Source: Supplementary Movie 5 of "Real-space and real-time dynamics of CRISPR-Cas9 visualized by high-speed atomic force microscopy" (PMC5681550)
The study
The authors use high-speed atomic force microscopy (HS-AFM) to film single, unlabelled, purified Streptococcus pyogenes Cas9 molecules, alone, with guide RNA, or with guide RNA and target DNA. Cas9 is an RNA-guided enzyme with two DNA-cutting domains, HNH and RuvC; its cutting activity needs Mg2+.

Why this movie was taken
Wild-type Cas9, guide RNA and a 600-bp double-stranded DNA carrying one target site with a TGG PAM were pre-assembled without Mg2+, adsorbed on AP-mica (APTES-treated mica), and MgCl2 was added during imaging. No fluorescence is used: colour is height, dark being low and bright being high. Three representative molecules are shown; text cards give imaging conditions. The opening card reads 61 × 40 nm2, 0.2 s per frame, played at 3× speed; whether the other clips share these settings is not known from the material seen. A clock in seconds is printed on the images. Coloured arrows were added by the authors. Room temperature.

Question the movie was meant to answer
How do the shape of the DNA-bound Cas9–RNA complex and its DNA behave over time when Mg2+ is present?

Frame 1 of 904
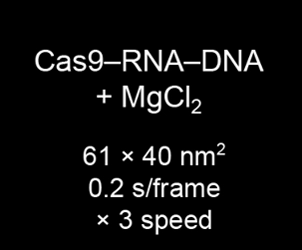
Cas9 is a two-lobed nuclease: its recognition lobe cradles the guide RNA, while its nuclease lobe carries the HNH and RuvC domains and the site that reads the PAM. From structural and biochemical work, Cas9–RNA first binds the TGG PAM, then melts the adjacent duplex so that the guide pairs with 20 nucleotides of the target strand, forming an R-loop. HNH cuts the target strand and RuvC the displaced strand, and both need Mg2+. Crystal structures and FRET studies place HNH in several positions, some with its active site far from the scissile phosphate, so it must swing into place before cutting. Bulk studies also show that Cas9 holds its cut ends tightly, so cleavage and DNA release are separate steps.

Here the complex was assembled without Mg2+, which should let it bind its target but leave it unable to cut; adding MgCl2 asks whether a domain then moves and whether the DNA parts afterwards. The surface could slow either step, since AP-mica holds DNA electrostatically. So far only the title card is shown, naming Cas9–RNA–DNA plus MgCl2 at 0.2 s per frame, so no molecule's conformation or cleavage state can yet be judged.

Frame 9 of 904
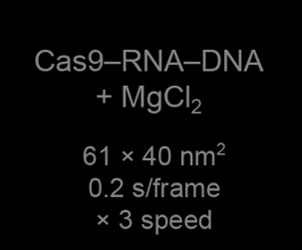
No Cas9 complex is in view yet: the title card is only fading out, so the system's response to Mg2+ cannot be judged.

The stated scale does set what the coming clip can show. A 600-bp duplex is about 200 nm long if fully stretched, while Cas9 is roughly 10–15 nm across. A 61 × 40 nm field can therefore hold the protein and the nearby DNA, but probably not both distant DNA ends. Release would have to be read from a DNA arm leaving the protein, and a nick or a cut whose ends stay held would probably leave the outline unchanged. At 0.2 s per frame, a domain that stays displaced for several frames could be followed, whereas faster HNH excursions would be blurred or missed.

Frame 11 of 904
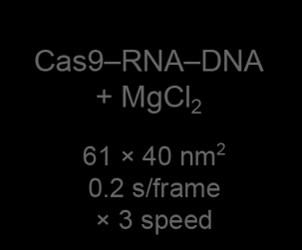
Cas9 and its DNA are still not in view: the title card is only fading further, so the complex's response to Mg2+ remains untested.

When a molecule appears, its starting state will matter. From other work, R-loop formation does not strictly need Mg2+, so the pre-assembled complex has probably already paired its guide with the target and would be waiting mainly on metal. HNH is thought to use one Mg2+ ion and RuvC two to activate water and cut the DNA backbone. Mg2+ diffuses to a surface-bound protein quickly once it is mixed in, so any long delay before a shape change would more likely reflect slow mixing, domain rearrangement or surface contacts than diffusion itself. The card does not say when MgCl2 was added relative to the clip's clock, so clock times cannot yet be read as reaction times.

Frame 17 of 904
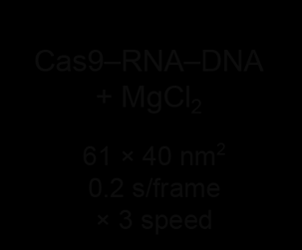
The Cas9–RNA–DNA complex is still not shown: the title card has almost gone to black, so these frames say nothing about whether Mg2+ has triggered a domain movement, a cut or DNA release.

When a molecule does appear, height should help separate its parts. Duplex DNA is about 2 nm thick and the protein is several nanometres tall, so DNA arms should form low strands leaving a taller body. In crystal structures, two flexible linkers tether HNH to RuvC, so HNH can move as a unit while the rest of the nuclease lobe holds the DNA. A small protrusion that repeatedly shifts at the protein's edge could therefore be HNH, but without a label, a tilting of the whole protein or a mobile DNA segment could look similar.

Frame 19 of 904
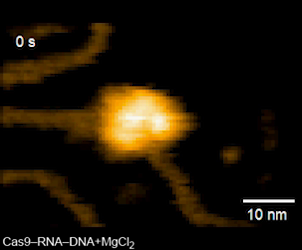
One Cas9–RNA complex is now in view and still holds its target DNA. The protein forms a tall body about 18 by 15 nm, slightly broadened by the tip, and two low DNA arms leave it, one from the side and one from beneath. The DNA between them is hidden by the protein, where the guide is probably paired with the target strand. The arms leave at an angle, so the DNA path is bent across the protein. R-loop structures show a bend, but adsorption could also set this angle.

Both arms remain attached at 0 s, so neither product end has been released, although an uncut, nicked or fully cut but held DNA would look alike. The protein's top has several peaks and one side tapers, as expected for a multidomain enzyme, but one frame cannot identify HNH. The other strands nearby may be distant parts of the same 600-bp DNA or separate molecules.

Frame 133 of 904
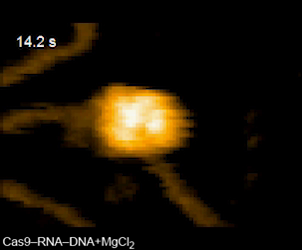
The complex keeps hold of its DNA for these 14 s, while part of the protein makes a brief excursion and returns. From 2.4 to 4.6 s the side facing the authors' arrow sits lower in most scans and the height shifts to the far side of the body. It looks partly restored near 4 s, and by 5 s the starting pattern is back, so this side flickers for about 2 s rather than switching once. A tethered domain such as HNH swinging between positions would fit, as FRET work suggests it does, but the site is unlabelled. Similar excursions of up to about 3 s appear in the authors' companion film of the complex with no MgCl2 listed, so this one need not be a response to Mg2+. Several of the scans are streaked, so tip contact could contribute.

Both DNA arms still enter the protein at nearly the same places. The side arm sways and looks frayed at 14.2 s, probably because this loosely adsorbed duplex moved during the scan. Such bending does not indicate cutting. If cleavage has occurred, Cas9 is still holding both ends.

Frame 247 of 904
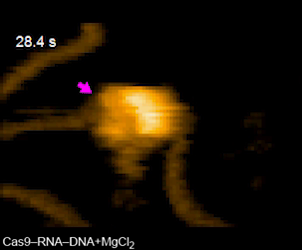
Cas9 enters a second, longer-lived conformation and then seems to loosen its hold on one part of the complex. Between 16.2 and 16.4 s the side marked by the authors' arrow drops, leaving three separate peaks, and it stays low in every view to 28.4 s. A state lasting about 12 s makes a tip-driven glitch less likely than it was for the earlier excursion, and it outlasts the excursions, up to about 3 s, in the companion film without MgCl2. It fits a domain swinging to another stable position, probably HNH moving toward its cleavage site, though nothing labels it.

The lower DNA arm then jumps partway through the scan at 27.6 s. By 28 s it meets the protein some 5 nm farther toward the tapered end, the peak nearest it has sunk, and a low, ragged extension hangs from the protein, about 6 nm long by 28.4 s. The extension could be a mobile domain, RNA or freed DNA. Cleavage could have loosened this DNA, but both arms still touch Cas9 at 28.4 s, so release is not shown.

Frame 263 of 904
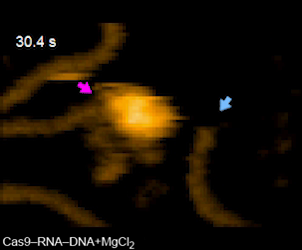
Cas9 now lets go of one side of its target, the first direct sign that this DNA has been cut. The lower arm still touches the protein's tapered end at 28.6 s. By 29 s its free end has swung about 2 nm clear of the protein, yet it touches again at 29.2 s, parts at 29.4 s and touches once more at 30 s. At 30.2 and 30.4 s it stands nearly 4 nm away, while the side arm stays bound. Release is thus a series of partings and re-contacts over about a second. Had Cas9 simply fallen off intact DNA, one continuous strand would remain, so both strands were probably cut. The break itself could have come earlier, hidden in the protein.

The domain shift came before release, as expected if HNH must dock before cutting. In bulk, product release with a 20-nucleotide guide is far slower, about 0.00085 per minute (PMC12217974), so the pull of the mica on the arm or tip contact may have helped here.

The tall body, already shrinking before the arm parted, keeps shrinking, while the low extension spreads into mobile lobes separate from the departing arm. The extension is therefore not that duplex; loosened protein or RNA remains possible.

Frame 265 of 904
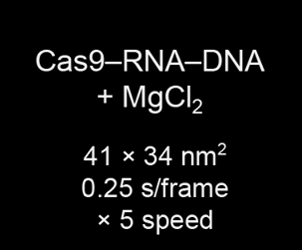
The first Cas9 complex leaves view at 30.4 s having freed one DNA end while still holding the other arm, so its record does not show whether it ever let go completely. That would fit bulk work in which Cas9 is close to single-turnover: it cuts once, then stays on part of its product because PAM contacts, and often guide–target pairing, persist after cutting (PMC12217974).

A card now introduces a second clip with the same ingredients, at 41 × 34 nm and 0.25 s per frame, played at 5×. No new molecule is visible yet. What matters is whether it repeats the order of a lasting domain shift followed by DNA release, since one molecule cannot separate a required step from coincidence. The smaller field will include only short DNA stretches beside the protein, so a released arm could soon leave view.

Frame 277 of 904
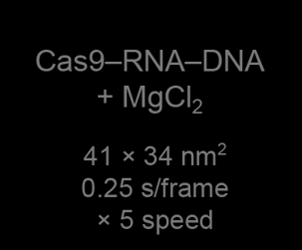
The second Cas9 complex is not yet in view, as its title card is only fading, so there is no new evidence on how Mg2+ affects the protein or its DNA.

Which arm the first molecule freed remains open. From other work, Cas9 cuts about 3 bp from the PAM, so the PAM-distal target strand should stay paired with roughly 17 nucleotides of guide RNA, while the PAM-proximal piece is held mainly by protein contacts. Freeing the PAM-distal arm would therefore mean peeling apart or carrying off much of that hybrid, although its displaced strand is known to come loose readily after cutting. Even so, cryo-EM with guides altered to weaken PAM-distal pairing caught Cas9 after it had lost the PAM-distal half of its product, with its PAM contacts still holding the other half (PMC12217974). The PAM-distal arm is thus the likelier one to have left, but nothing in the image marks the PAM, and the second molecule may not reveal it either.

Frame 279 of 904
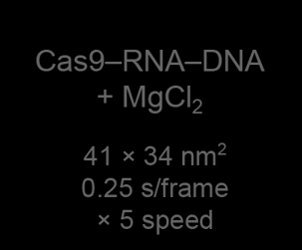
The second Cas9 complex is still hidden behind its fading title card, so nothing new can be said about domain movement, cutting or release.

One point bears on how to read the coming clip. In biochemical work, HNH's position also controls RuvC: when HNH is kept from docking, RuvC cuts the displaced strand poorly, even though its own active site is intact. A single domain movement could therefore license both cuts, which would explain why the first molecule's DNA parted as a whole duplex after one lasting shape change. If the second molecule instead shifts shape repeatedly without losing an arm, that would probably mean that HNH is sampling positions without staying docked, or that the DNA is already cut and held. Height alone could not separate these two.

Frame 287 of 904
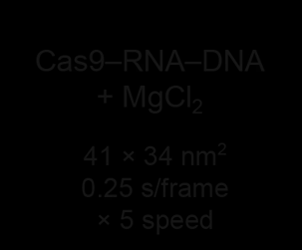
The second Cas9 complex is still not in view, because its title card has only faded almost to black, so this interval says nothing about domain movement, cutting or release.

One point from other work helps set its likely starting state. Single-molecule FRET suggests that Mg2+ does more than supply catalytic metal: without divalent ions, HNH on a fully matched target tends to stop at an intermediate position, and adding Mg2+ lets it reach the docked, cutting-ready one. Complexes assembled without Mg2+ would therefore probably begin with HNH undocked and move it once the ion arrives. A shape change early in this clip would fit that, but the card does not say how long Mg2+ had been present, so the molecule could already be docked, or even cut, at its first image.

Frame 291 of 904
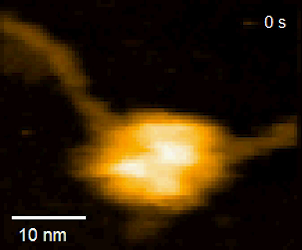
A second Cas9–RNA complex starts out with both sides of its target DNA still held. One low duplex arm leaves each end of the protein, and they are angled so that the hidden path between them must bend, as in the first molecule. Two separately adsorbed complexes sharing this bend makes it more likely that Cas9 imposes it, although the mica could still set the exact angle. Only about 20 nm of one arm and 8 nm of the other are in view, roughly 60 and 25 bp, so release would have to show as a gap at the protein's edge.

The body, about 22 by 14 nm, carries two tall peaks some 6 nm apart with lower shoulders around them. Either peak could include HNH, but one image cannot tell whether it is docked or the DNA already cut. A short, low stub also projects below the protein; it may be guide RNA, a flexible segment or loose material on the surface.

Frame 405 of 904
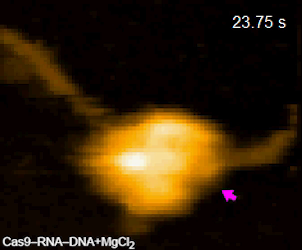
The second Cas9 complex switches into a long-lived new conformation while keeping hold of its DNA. At 5 s both tall peaks are still present. By 6 s the one nearer the short DNA arm has dropped to about the height of its surroundings, and the lower edge of the body bulges out slightly. The other peak stays tall, and the altered pattern is seen in every view through 23.75 s, about 18 s, though very brief returns between views could be missed. A blunted tip should have lowered both peaks, so part of the protein probably moved. HNH swinging toward its docked position would fit, but local tilting or other domains could contribute. Complexes in the companion film without MgCl2 show excursions of only about 3 s or less, so a stay this long fits Mg2+ helping to hold the new position.

This repeats the first molecule's lasting shift, but not yet its release. The short arm bends yet stays joined, while the long arm thins or breaks up where it meets the protein in some scans and rejoins in others. Cas9 may therefore be waiting to cut, or already holding cut ends.

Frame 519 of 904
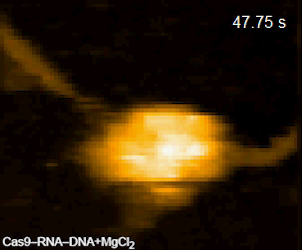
The second complex proves to be switching rather than settled. The peak nearer the short DNA arm is tall again by 27.25 s, after streaked scans at 26 to 27 s, dips for under a second near 29.75 s, is low from about 34.25 to 36.5 s and again from 40 to 41.75 s, and is tall otherwise through 47.75 s. The earlier stay of many seconds is thus reversible, and the new low spells last about 2.5 s or less. Because the low pattern at 36 s closely matches that at 23.75 s, a defined part of the protein probably moves between two preferred positions. HNH sampling docked and undocked states would fit, though local tilting remains possible. Low spells this short also occur in the companion film without MgCl2, so they need not mean docking.

Cas9 keeps both arms throughout. The short arm swings and returns, and the long arm, faint at its junction early on, joins the protein clearly at 38.5 and 44.25 s, so that thinning was not release. Switching alone evidently need not free DNA; whether it has already been cut stays hidden. At 47.75 s the body's lower part drops abruptly partway through the scan, suggesting loosened protein or a tip disturbance.

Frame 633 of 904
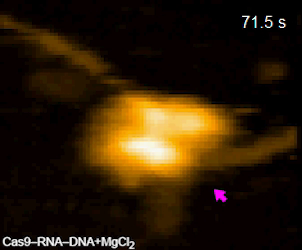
The second Cas9 complex keeps switching and then opens further, apparently uncovering part of the DNA it was holding. A low, mobile extension appears beside the short arm between 52.25 and 56 s and is not seen afterward; loosened protein, RNA or passing material could produce it. The side near the short arm is tall through 58 s, low from 58.5 to 60.25 s and mostly raised again in streaked scans up to 65.5 s. From 66 s it is low in every view to 71.5 s. These last drops go deeper: that corner of the body falls to about duplex height, so the short arm can be followed some 4 nm farther inward. A mobile domain, probably HNH, may have swung off the DNA toward the rest of the protein; a shift of the arm or partial unfolding could look similar.

Cas9 has still not clearly released either arm. The long arm breaks up or stops short of the protein in several scans, as at 57.25 and 62.25 s, but meets it again at 64 and 67.25 s, as expected for DNA wobbling under the tip. The body was whole again by 48.5 s, so the earlier abrupt drop was more likely a brief disturbance than lasting loosening.

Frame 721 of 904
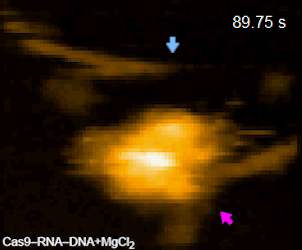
Cas9 now releases the long arm of its target, so this DNA has probably been cut through both strands. The open conformation holds in every view from 71.5 to 84 s, with the corner beside the short arm low and the long arm still at the protein's edge. At 86.5 s the long arm has parted and appears only in pieces, presumably because it moved during the scan. By 89.75 s it lies about 6 nm away with a free end, while Cas9 keeps the short arm. The freed arm shows several nanometres more duplex than before, suggesting that its end came from beneath the protein, though sliding could contribute.

This repeats the first molecule's order of a sustained shift followed by one-sided release. It supports HNH docking before cutting, but the moment of cutting remains hidden. The protein's ridge beside the departing arm also falls and becomes ragged, probably because losing that DNA loosens the protein.

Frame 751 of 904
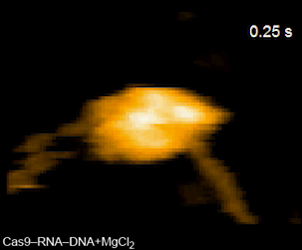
A third Cas9–RNA complex, filmed at 48 × 34 nm and 0.25 s per frame, begins with both sides of its target DNA still held, so it offers a fresh test of whether a lasting domain shift precedes release. At 0.25 s one duplex arm reaches the protein's blunter end and the other its lower flank, just below the tapered end. They diverge at roughly a right angle, so the hidden DNA must bend, as in the first two molecules. That supports Cas9 imposing the bend, though adsorption may widen or narrow it. The first arm is broken into offset pieces, probably because it swayed as it was scanned, so this is not evidence of cutting.

The body carries two tall peaks and lower shoulders, resembling the closed starting form of the second complex. Part of it drops abruptly along one scan line, which could be a fast domain movement or a tip disturbance. HNH's position and whether the DNA is already cut remain unknown. The second complex was last seen holding its short arm, so complete release was not shown there either.

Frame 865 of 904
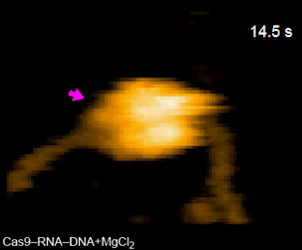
The third Cas9 complex changes shape just as its grip on one DNA arm changes. Through 4.5 s this arm joins the flank beneath the tapered end; at 5 s its inner end looks loose, and by 5.25 s it has moved to the tapered tip. The central peak is still tall in that scan and drops at 5.5 s, so here the DNA shifted first, by a fraction of a second. The peak then stays lower except in one scan at 8.75 s, when it is fully back, so the change is still reversible. A docking HNH domain could lower the peak, but nothing labels it.

From about 10.5 to 13.25 s the whole complex also rocks: the retained arm's entry swings by some 20–30° around the body and a cleft opens between two high lobes, then by 13.5 s it has largely turned back and the cleft is less open. Turning of the whole protein on the mica therefore explains part of this broader change. During the rocking the loosened arm seems to part by about 3 nm at 12.5 s and touches again by 12.75 s. Cutting is possible, with the ends now weakly held, but lasting release is not shown. The opposite arm stays firmly bound.

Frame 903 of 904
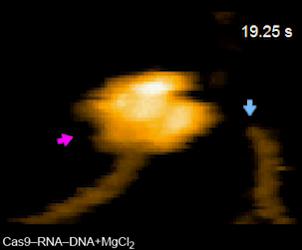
Cas9 releases one arm of its third target, so this DNA too has probably been cut through both strands. The arm's inner end still lies against the protein's tapered end at 15.5 s. In the next scan, at 15.75 s, it is free, and through 19.25 s it stays about 3–6 nm away. In that same 0.25 s the protein swivels on the mica: the entry point of the retained arm turns by some 30°, the cleft between the two high lobes opens again, and the protein stays turned. Losing one tether probably let Cas9 settle there. Since it had already rocked this way and back while the arm was still touching, the swivel could equally have pulled cut ends apart.

Lasting release comes about 10 s after the central peak first dropped, so although the arm loosened early, the order again is shape change, then one-sided release. That fits HNH docking before cutting, but HNH is unlabelled and the moment of cutting stays hidden inside the protein. Cas9 keeps the other arm in all three molecules, consistent with its slow turnover. Three chosen examples cannot give rates or show that each shift causes cutting.

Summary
Cas9–RNA holds its target DNA by guide pairing and PAM contacts. From other work, its HNH domain must swing to the target strand before Mg2+-dependent cutting, and single-molecule FRET shows that it cannot dock without divalent ions (PMC5547770). All three complexes began with two duplex arms meeting the protein at an angle, so the hidden DNA probably bends.

The first flickered from 2.4 to 4.6 s, entered a lasting altered shape at about 16.4 s, first parted from one arm at 29 s, and after brief re-contacts held it nearly 4 nm off at 30.4 s. The second lowered the peak nearest its short arm by 6 s and kept it low for about 20 s, then switched back and forth. It stayed low from 66 s, and the long arm parted between 86 and 86.5 s. In the third, one arm moved at 5.25 s and the central peak dropped at 5.5 s, returning in one scan at 8.75 s. The complex rocked on the surface from 10.5 to 13.25 s, and the arm was freed at 15.75 s as the body swivelled.

Each kept its other arm while in view. Separated duplex ends imply that both strands were cut, although the cutting itself stayed hidden inside the protein.

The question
The movie answers it partly. With Mg2+ present, the DNA-bound complex changes shape over seconds, often reversibly, then lets go of one DNA arm and keeps the other. Frames 151–263 show this for the first molecule, frames 319–721 for the second, and frames 789–903 for the third.

The authors' companion film of the complex with no MgCl2 listed is a useful comparison. Over about 160 s in three molecules, it shows similar excursions, but only of about 3 s or less, and both arms are retained throughout. Brief flickers therefore do not need Mg2+, while the shifts of about 10 to 20 s and the release are seen only with it. This fits HNH docking, then cutting, then release. HNH is unlabelled, however, and tilting, other domains or tip contact could contribute. In the third molecule the arm moved just before the peak dropped. The time of Mg2+ addition is unknown and a few chosen molecules give no rates, so causation remains unproven.

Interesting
First, the second complex switched repeatedly between similar shapes, with low spells from under 1 s to about 20 s, without losing DNA. HNH may sample its docked position before committing, or move over DNA already cut. I am fairly sure of the switching, but unsure of the domain. Tagging HNH, crosslinking it, and comparing catalytically dead Cas9 with Mg2+ would help.

Second, each Cas9 freed only one arm, within a minute and a half of filming, although bulk product release takes many hours (PMC12217974). The surface or the tip may hasten it; high-speed AFM scanning can break even streptavidin–biotin (PMC7496922). Cryo-EM with weakened guides shows the PAM-distal piece leaving and the PAM side kept (PMC12217974), so the same side may leave here, but that is unmarked. DNA with unequal arm lengths or an end tag would identify it, and weaker surface adsorption or gentler scanning would test the outside forces.

Third, the first molecule lost a peak, shrank and grew a low, mobile extension about 1 s before its arm parted, whereas the second became ragged as its arm left. Loosening of the protein may therefore help free the DNA as well as follow from it, but tip damage is quite possible. Lower imaging force, tagged RNA and FRET in solution could separate these.

